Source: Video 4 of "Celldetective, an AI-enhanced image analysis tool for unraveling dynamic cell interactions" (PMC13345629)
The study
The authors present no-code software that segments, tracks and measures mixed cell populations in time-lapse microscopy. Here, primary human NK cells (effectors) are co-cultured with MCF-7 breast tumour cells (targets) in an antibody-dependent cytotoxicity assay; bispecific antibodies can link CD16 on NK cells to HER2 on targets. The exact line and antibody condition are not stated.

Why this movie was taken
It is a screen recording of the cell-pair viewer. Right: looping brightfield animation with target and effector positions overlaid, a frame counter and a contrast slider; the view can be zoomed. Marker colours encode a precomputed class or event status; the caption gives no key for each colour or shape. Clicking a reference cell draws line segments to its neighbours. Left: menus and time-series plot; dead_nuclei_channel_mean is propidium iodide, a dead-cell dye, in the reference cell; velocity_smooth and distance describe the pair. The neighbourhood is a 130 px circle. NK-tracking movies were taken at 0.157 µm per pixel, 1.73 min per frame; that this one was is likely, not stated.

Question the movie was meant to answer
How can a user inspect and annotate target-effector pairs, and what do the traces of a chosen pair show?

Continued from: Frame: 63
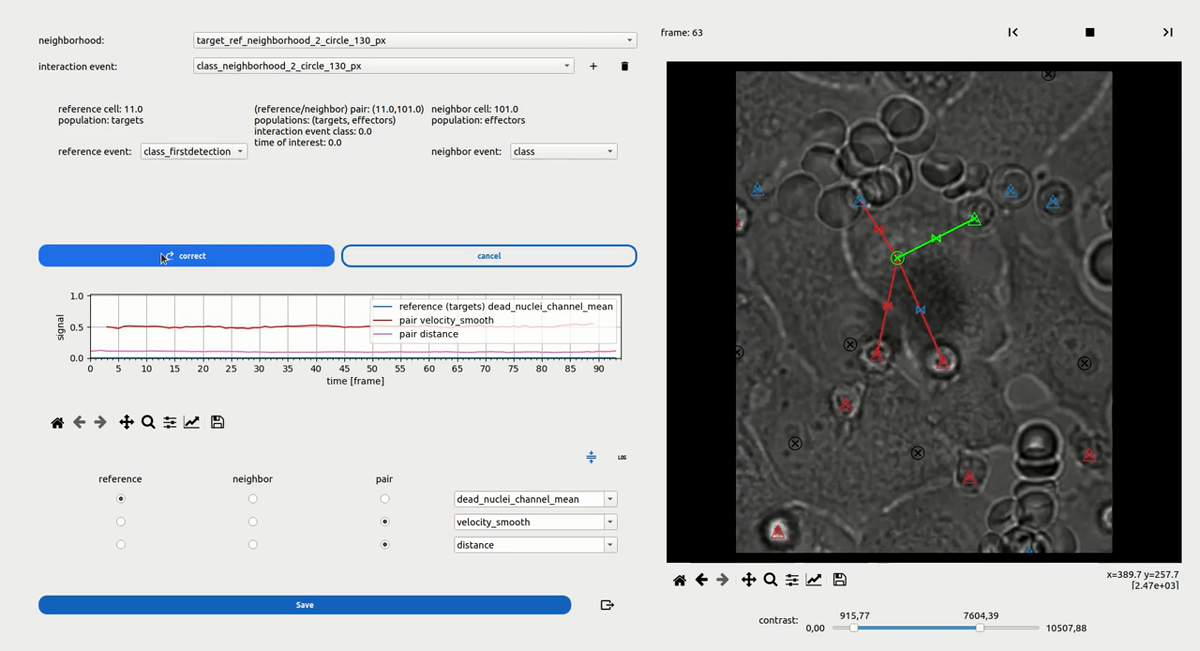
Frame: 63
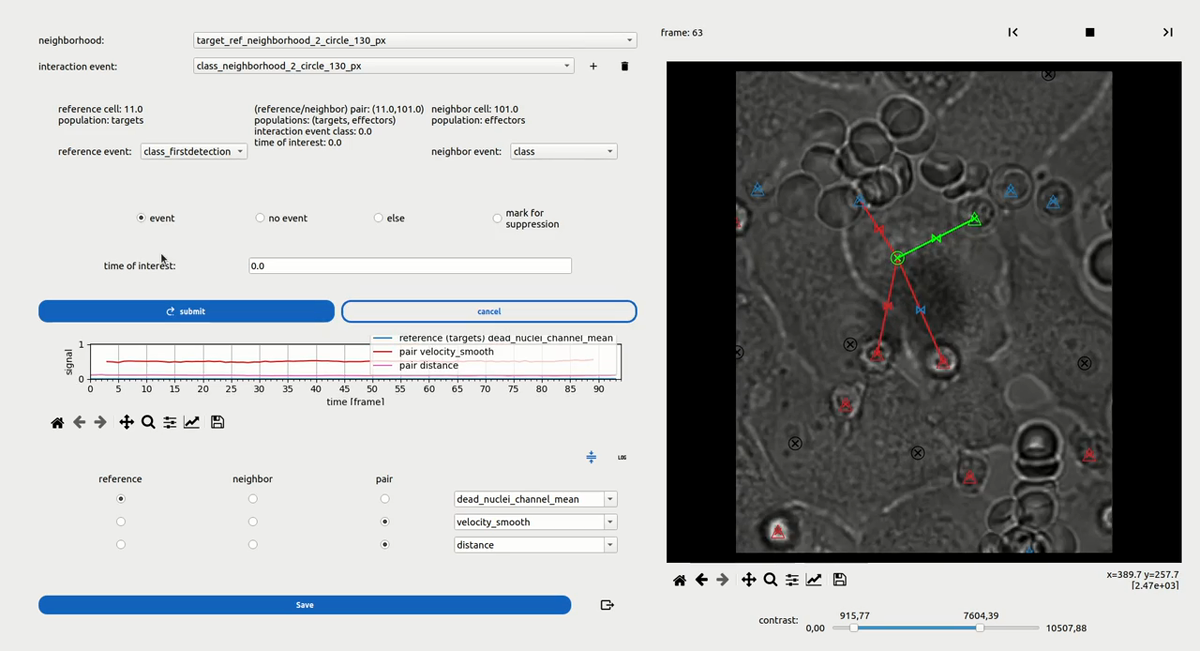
The cells did not change: playback is halted at frame 63, and target 11 is still flat and intact with NK cell 101 beside it. The pair's annotation has been opened, with "event" already selected at time 0. This ties class 0 to a scored event and supports the earlier reading that the two cells were already neighbours when recording began.

Biologically, time 0 is therefore probably not the moment NK cell 101 arrived. The true encounter may have started before the first frame, so any delay from contact to killing measured from time 0 could be too short. The label comes from a 130 px neighbourhood, so it records proximity, not a formed synapse, CD16 triggering or perforin release. The traces look lower only because the plot has been squeezed. The propidium iodide line still runs along zero, so the scored event comes with no visible sign of target death.

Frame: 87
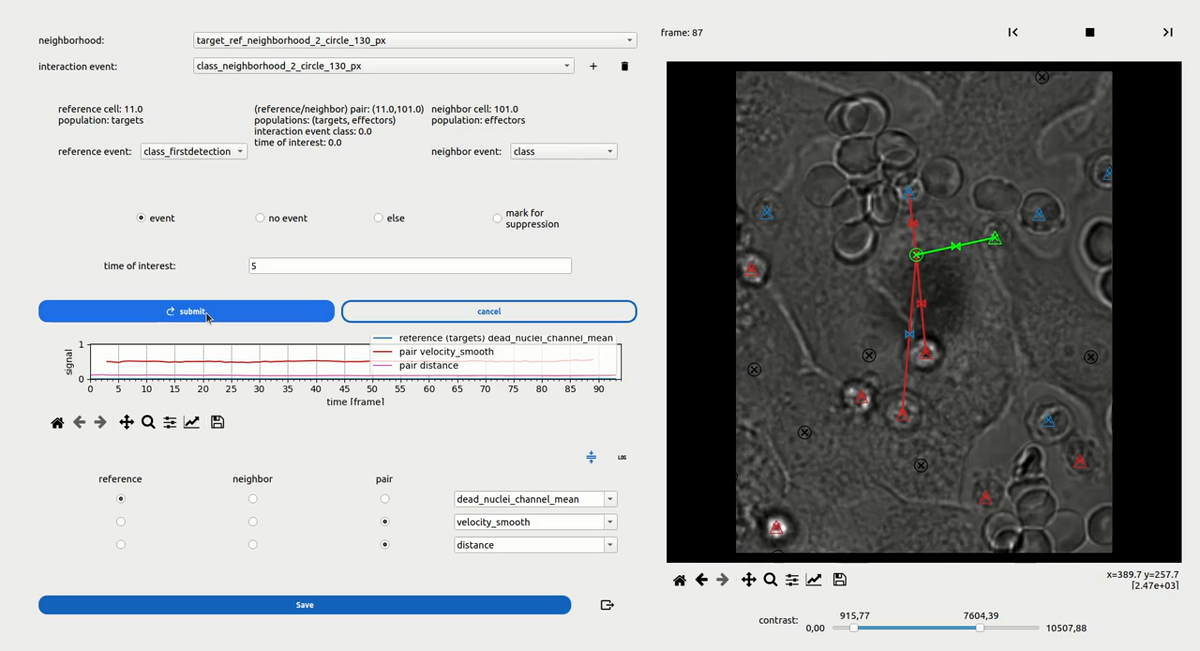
Two NK cells on the tumour-cell surface below target 11 meet and then part, over about 42 minutes at the likely rate, so their attachments are not fixed. Their separation roughly halves by frames 75–79, to about 6 µm between centres at 78, so that they all but touch, then widens again by 87. The left one moves off, ending about 60% farther from target 11, mostly after 79, while the other stays close. Brief adhesion and release fits probing of the surface better than a lasting synapse, though the cell bodies alone cannot show synapse state. Another likely NK cell emerges from among the stacked discs, briefly pointed at 79, as expected of active crawling.

NK cell 101 holds its distance, and target 11 stays flat with its dye trace along zero. The entered event time becomes 5, yet the stored value still reads 0, so this is an annotator's edit, not evidence of later contact.

The left cell's pair mark has reversed by about frame 73, as it moves back out of the 130 px circle, which supports reading the mark as proximity.

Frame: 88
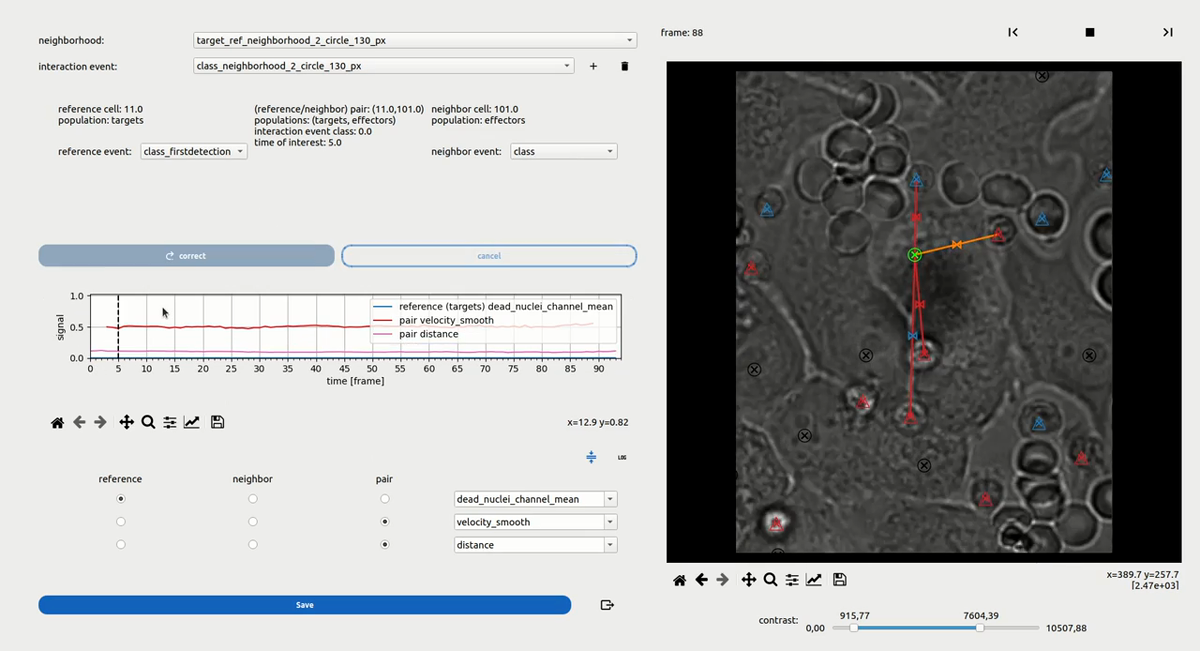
NK cell 101 and target 11 remain neighbours through this single step, under two minutes at the likely rate, and target 11 is still flat with its dye trace along zero. What changes is the record: the pair's event time now reads 5, about nine minutes into recording. Nothing in the traces singles out that moment. Distance stays level and the small velocity dip there is no larger than later wobbles, so time 5 need not mark synapse formation or a lytic hit. The changed marks on this pair accompany the edit and are not a cell response.

The effector above target 11 shifts about 20% farther away, roughly 2 µm at the likely scale. It lies beside a disc cluster that also rearranges, so passive displacement is as likely as crawling. The column of stacked discs elsewhere persists, although its members tilt and shift within the same step, fitting weak rouleaux adhesion that lets red blood cells slide over each other. The two NK cells below stay apart.

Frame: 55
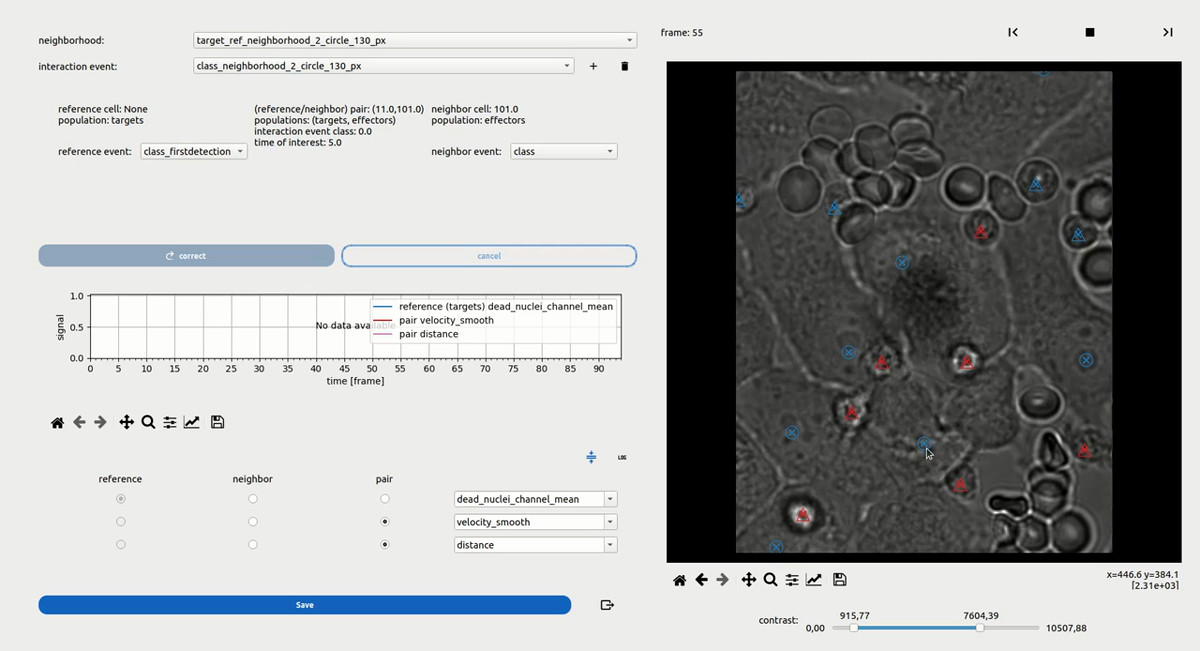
The rounded tumour cell below target 11 divides again in the replay, and its daughters respread rather than being lysed. It is one thick-rimmed sphere at clock frames 5 and 13. At 42 a deep notch separates two bodies: one still rounded and rimmed, the other paler, flatter and grainy. At 46 the difference persists, and by 55, about 22 minutes after the notch at the likely rate, both lie flat side by side. That fits cytokinesis followed by cortical relaxation and renewed adhesion, with one daughter spreading sooner than the other. Neither body blisters or collapses, though NK cells sit along their border throughout, so close proximity to several NK cells did not stop the division. No chromosomes or dye trace are shown here. One target mark stays near the junction, so tracking may treat both daughters as one cell.

The changed target marks and empty plot follow deselection, not a cell response.

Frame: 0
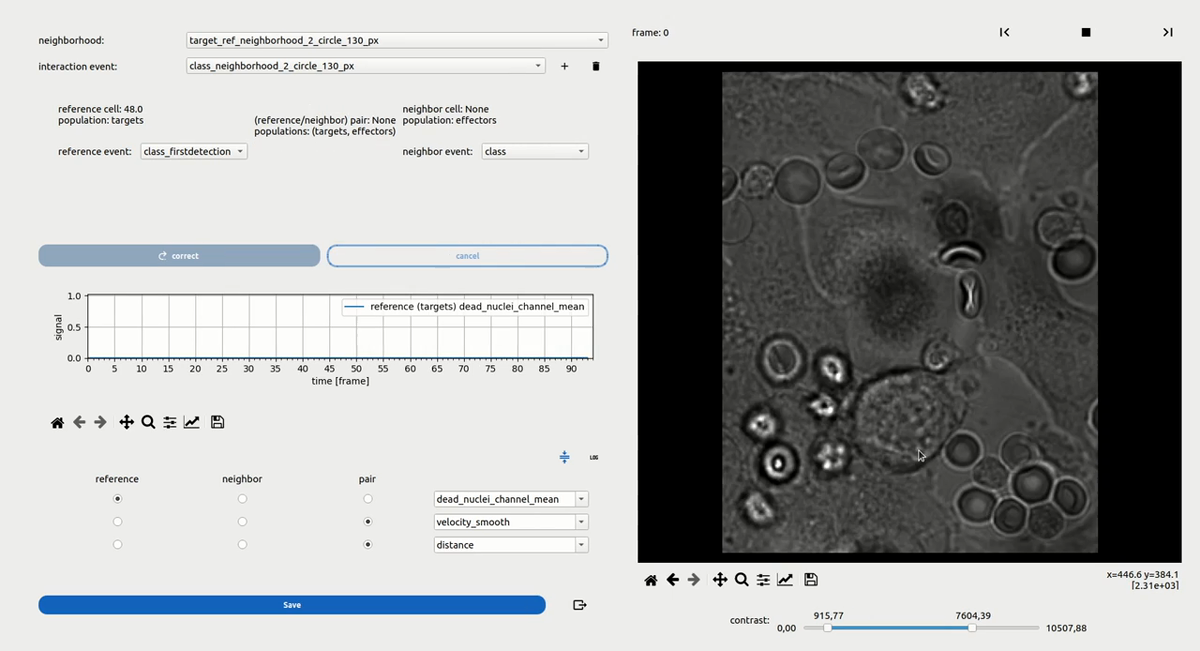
The tumour cell that divided now has a dye trace, and it gives no sign that NK cells breached its membrane. Target 48 was selected with the pointer on the mark near the junction of the two flattened bodies, so it is probably this cell. Its propidium iodide trace lies along zero across the plotted time, including frames 36–55, when the rim failed. Perforin lysis should let the dye reach DNA, so this supports mitotic exit. The axis is normalised, so a small rise could be hidden, granzyme-driven apoptosis can delay dye entry, and one track may follow only one daughter.

The recording has looped to frame 0, so the cell has not rounded up again. It starts as one granular sphere, a little over two disc diameters wide, with small textured cells clustered along one side and another on its upper border. NK cells were therefore probably beside it before it divided, without visible killing. The missing marks are a display change.

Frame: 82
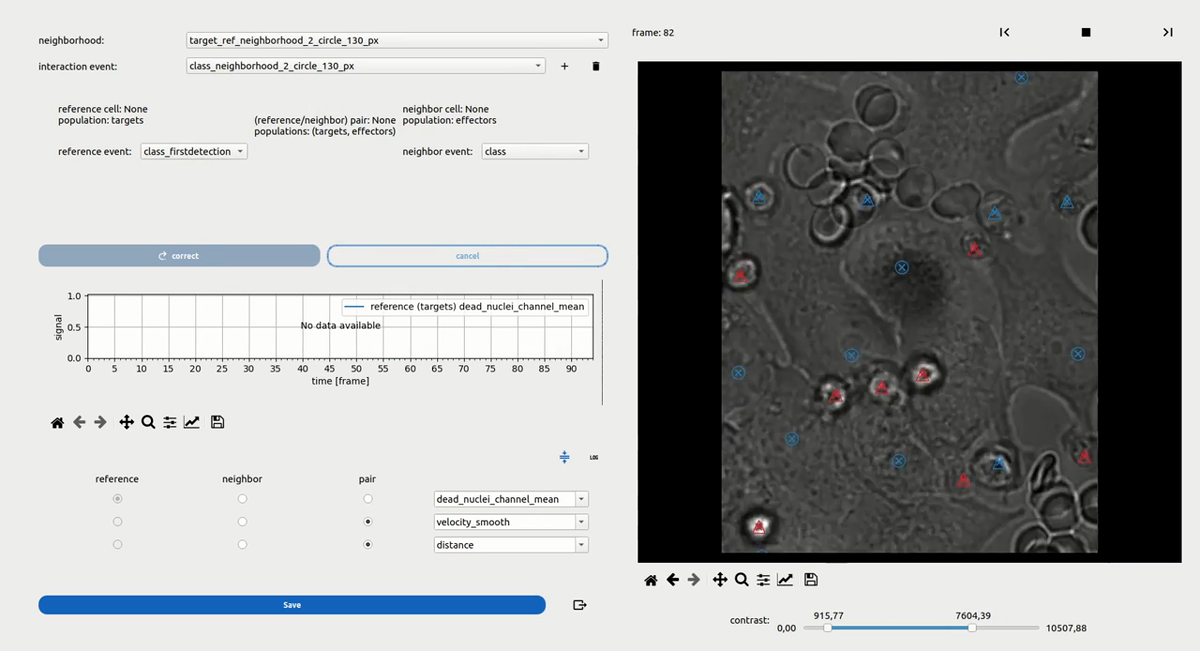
Target 48, probably the cell that divided, stays spread without blebbing or collapse as NK cells regroup along its border. Its dye trace lies on zero until it is deselected between frames 69 and 71. "No data available" after that is not a biological result.

The upper two of three NK cells there close to less than half their mid-fifties spacing, fastest between 61 and 71. By 82 the middle one has eased away from the right one and nearer the third on the left, making a row. Its earlier release from one neighbour is thus also an approach to another, as expected if NK cells probe along a surface while adhering weakly to each other. None visibly triggers killing.

The middle cell's pair mark with target 48 switches by 62, when it is farther away, and returns by 69, just as the right cell's mark switches. Each change comes near the 130 px boundary, about 20 µm, so the mark follows proximity rather than attack.

Another likely NK cell leaves the red-cell cluster and moves toward target 48 by about one disc width, probably by crawling, although the discs also shift.

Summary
NK cells find tumour cells by crawling and touching. A synapse can then release perforin and granzymes, and bispecific antibody, if present, could trigger it by bridging CD16 to HER2. Propidium iodide enters once the membrane fails. At the likely rate, frames 0–93 span about 2.7 hours, looped and replayed.

At the start, probable NK cells already lay beside target 11 and the rounded tumour cell below it. Target 11 stayed flat, with no visible dye rise, while NK cell 101 stayed near it almost throughout. The rounded neighbour, probably target 48, tightened its rim by frame 20 (35 minutes), cleaved into two bodies at 40–42 (about 70 minutes) and lay as two flat daughters by 55 (95 minutes). A second tumour cell divided at 54–58. NK cells on the first one's border met around 75–79, and one then parted. Smooth discs, probably red blood cells, drifted, packed and stacked. Elsewhere, two targets with NK cells attached became granular or blistered, one by 48 and one at 58–63. They are the best candidates for killing, but neither dye trace is shown, so I saw no confirmed NK kill.

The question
The movie answers the first part clearly. A user selects a target to draw its neighbours (frame 3), zooms in (4), picks a pair to load its traces (loop frame 0, 58), opens its annotation (63), enters a new event time of 5 (87) and sees the record updated (88). The mark on each link switches as an NK cell crosses the 130 px circle, about 20 µm, so it behaves as a proximity status.

It answers the second part only partly. For target 11 and NK cell 101, distance is nearly flat, velocity has small wobbles and target dye lies along zero. This supports persistent proximity without visible lysis. However, the traces are normalised to a 0–1 axis, so I cannot read real distances, speeds or a small dye rise. No killed pair is selected for comparison, and 130 px proximity does not prove a synapse.

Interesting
1. Contact with NK cells went with opposite outcomes: one tumour cell divided with NK cells at its border (frames 40–55), while two others broke down with NK cells attached (36–63). In other work, primary human NK cells killed through granules after one sustained contact of 10–20 minutes, and more slowly through Fas ligand over several brief contacts (PMC5216932). The NK cells here may differ in activation, or mitotic rounding may alter synapse formation. I am confident of the division, unsure what killed the others. Labelled histones plus degranulation or calcium reporters, with and without antibody, would test this.

2. NK cells on that border approached each other, nearly touched and regrouped into a row (61–87). They could be adhering to each other or following cues on the target surface. The movement is clear, its cause is not. Membrane labels, faster imaging and integrin blockade could separate these explanations.

3. The discs look like red blood cells and formed rouleaux-like stacks that loosened and re-formed (63–88). They may obstruct NK cells, shift them passively or confuse tracking. I am fairly confident of their identity, but the effect is a guess. Glycophorin A staining would identify them; comparing NK preparations with and without red-cell lysis would test their influence.

